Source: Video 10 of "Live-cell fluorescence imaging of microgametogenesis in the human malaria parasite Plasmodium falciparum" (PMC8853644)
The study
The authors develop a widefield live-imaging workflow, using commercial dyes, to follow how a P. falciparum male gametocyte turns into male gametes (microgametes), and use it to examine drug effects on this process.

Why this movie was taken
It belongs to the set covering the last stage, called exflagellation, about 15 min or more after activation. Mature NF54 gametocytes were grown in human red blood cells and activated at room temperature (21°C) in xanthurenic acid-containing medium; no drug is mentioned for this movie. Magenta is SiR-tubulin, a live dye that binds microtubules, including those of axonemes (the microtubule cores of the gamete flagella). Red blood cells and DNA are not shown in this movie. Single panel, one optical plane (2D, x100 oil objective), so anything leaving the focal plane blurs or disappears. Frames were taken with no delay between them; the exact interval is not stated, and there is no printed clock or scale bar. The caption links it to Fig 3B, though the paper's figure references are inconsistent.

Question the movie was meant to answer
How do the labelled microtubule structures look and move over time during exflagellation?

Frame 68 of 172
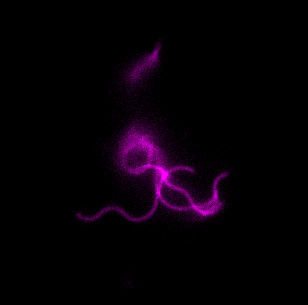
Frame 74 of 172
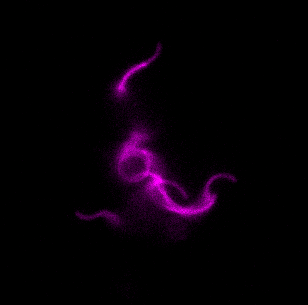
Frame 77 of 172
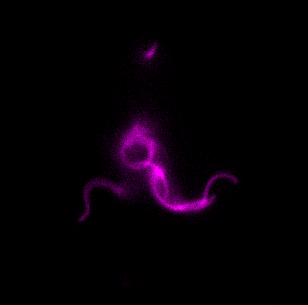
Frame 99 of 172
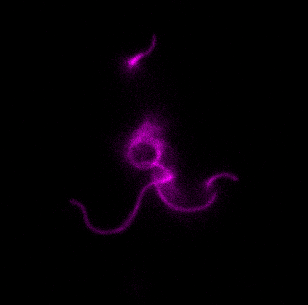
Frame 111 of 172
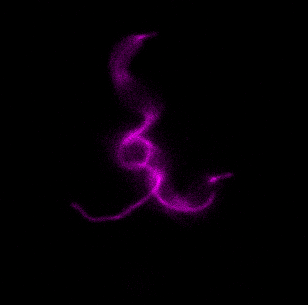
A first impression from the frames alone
A gamete with a loose inner end remains caught where it crosses its sister axonemes. Seen: a sharp-ended arm projects beyond the crossing in line with the opposite gamete (64, 68, 69, 142, 147, 152-157, 172), and the crossing slides along the stalk. At frames 6 and 10 the inner end appears to stop short of the bundle. The notes found the summed length constant to about 4% wherever both parts were traceable. Known: male gametes must separate from the residual body to swim. Inference: the axoneme has probably let go, and release is delayed by lateral contact, shared membrane or wrapping around sisters. This would be a release step distinct from detachment at the root. Overlap of two axonemes in projection is not fully excluded.

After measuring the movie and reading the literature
Fully emerged male gamete lingers, sliding past siblings
In one malaria parasite releasing its male gametes, one gamete whose whole flagellum core is already outside and loose at its inner end does not swim away but slides back and forth across its sister gametes; what holds it there is unknown.

The question was whether the sharp arm beside the residual body is the inner end of the gamete on the opposite side, and what that says about release. What holds this gamete cannot be tested here: the movie has tubulin in one plane, with no membrane, basal-body or red-cell signal. All that follows is one gamete in one cell.

The arm is there, and earlier than reported: at frames 20-24, at 47, clearly in 62-71, and repeatedly after 138. The decisive test is length. In 19 of 20 traced frames the path from left tip through stalk to arm tip is 149.5 +/- 2.8 pixels, although its parts vary from 72 to 115 and from 29 to 80. What one side gains the other loses (r = -0.98), matched by none of 20,000 shuffles. Paths joining two different axonemes have an SD of 21 pixels. When the arm is missing, in frames 8 and 11-13, 148-153 pixels lie outside the bundle. In frames 8 and 9 the inner end stops about 20 pixels short of it, without the flare of an axoneme leaving focus.

Some measurements fit less well. Frame 170 read 166 pixels, and 14 and 16 read 134 and 136. Endpoints were not placed blind. Sliding is up to 80 pixels by a fixed line but 60 by the brightest crossing point.

The interpretation needs correction. In Plasmodium the basal body leaves first (PMC10719364), so the inner end should be the trailing end; nothing has to let go at a root. The inferred length, about 16.5 um, is close to that of a complete microgamete. The gamete has probably just emerged fully.

Why it stays is open. Sliding argues against a fixed bond at the crossing. The dark gap in frames 8 and 9, while the far tip is mobile, favours an unlabelled link such as membrane awaiting scission, but that is two clear frames. From frame 20 the far tip is nearly still, as are sister tips later, so adhesion there may do the holding; the source's Fig 3 legend reports adhesion to red cells. A loose wrap around sisters is possible, but projection alone would also put the path across the stalk.

None of five other movies repeats it; two were too blurred to judge, and the S13 and S14 look-alikes are too long for one axoneme. The source does not describe it in the passages and figures examined. Gametes persistently adhering to residual bodies are already in print for P. berghei (PMC11246575). What is left as new is one live, measured example, under a taxane-based dye and strong light that may themselves delay release.

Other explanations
1. Arm is another axoneme overlapping in projection: about 5%. For: single plane, tangled crossing, S14 look-alike, endpoints not blind. Against: constant total, r -0.98, 0 of 20,000 shuffles, control SD 21 px, full length outside in frames 8, 11-13.
2. Inner end merely leaves focus in 8-10 and a root persists: about 5%. For: 2D widefield, some haze in frame 8. Against: no defocus flare, full length accounted for, free end later seen on the other side.
3. Held by distal-tip adhesion, the crossing a mere overlap: about 30%. For: tip static from frame 20, sister tips largely static later, source Fig 3 legend reports adherence to erythrocytes. Against: mobile tip in frames 6-16. No red cell is visible here, so untested.
4. Loose wrap, shared sleeve or sliding contact with sisters (reader's view): about 25%. For: path always passes the stalk. Against: any line from that tip to the arm must do so in projection. Untested.
5. Phototoxicity or taxane-based dye delaying release: can act with any of these and cannot be excluded. The paper reports phototoxicity and motion stopping on loss of viability; frame-to-frame difference falls from about 4.8 to 2.6, partly bleaching.

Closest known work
Nearest: PMC11246575 (passages opened), P. berghei Pb184. A legend states male gametes persistently adhered to residual bodies 10-20 min after induction; the text proposes a role in gamete/residual-body binding. Same: gamete retained after formation. Left as new: one live, measured example in P. falciparum where the retained axoneme is complete, loose at the inner end and slides.
PMC10719364 (passages opened), volume EM of P. berghei: basal bodies emerge first; microgamete axonemes 15.6 +/- 1 um. Predicts the polarity and length; fixed cells, release not followed.
PMC13485598 (passages opened): MPD2 is needed for efficient microgamete release; genetic, no such geometry in the passages read.
PMC4743101 (passages opened): basal-body review, no release step found.
PMC8853644: the source (opened).

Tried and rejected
Splitting at the brightest point gave unstable parts (r -0.90 with frame 170's bad trace included), so a fixed line was used. Frame 170's first trace doubled back (172 px), was re-drawn (166 px), and is excluded. Beat direction could not be read: crests seem to alternate between frames and the interval is unknown. S13 and S14 through-filaments were tested as repeats and are too long. The left-tip detector can miss defocused tips, so medians and MAD were used. Distance of inner end to stalk (17-44 px) is biased, because only frames with a visible end near the stalk were measured; I no longer use it as evidence for a tether.

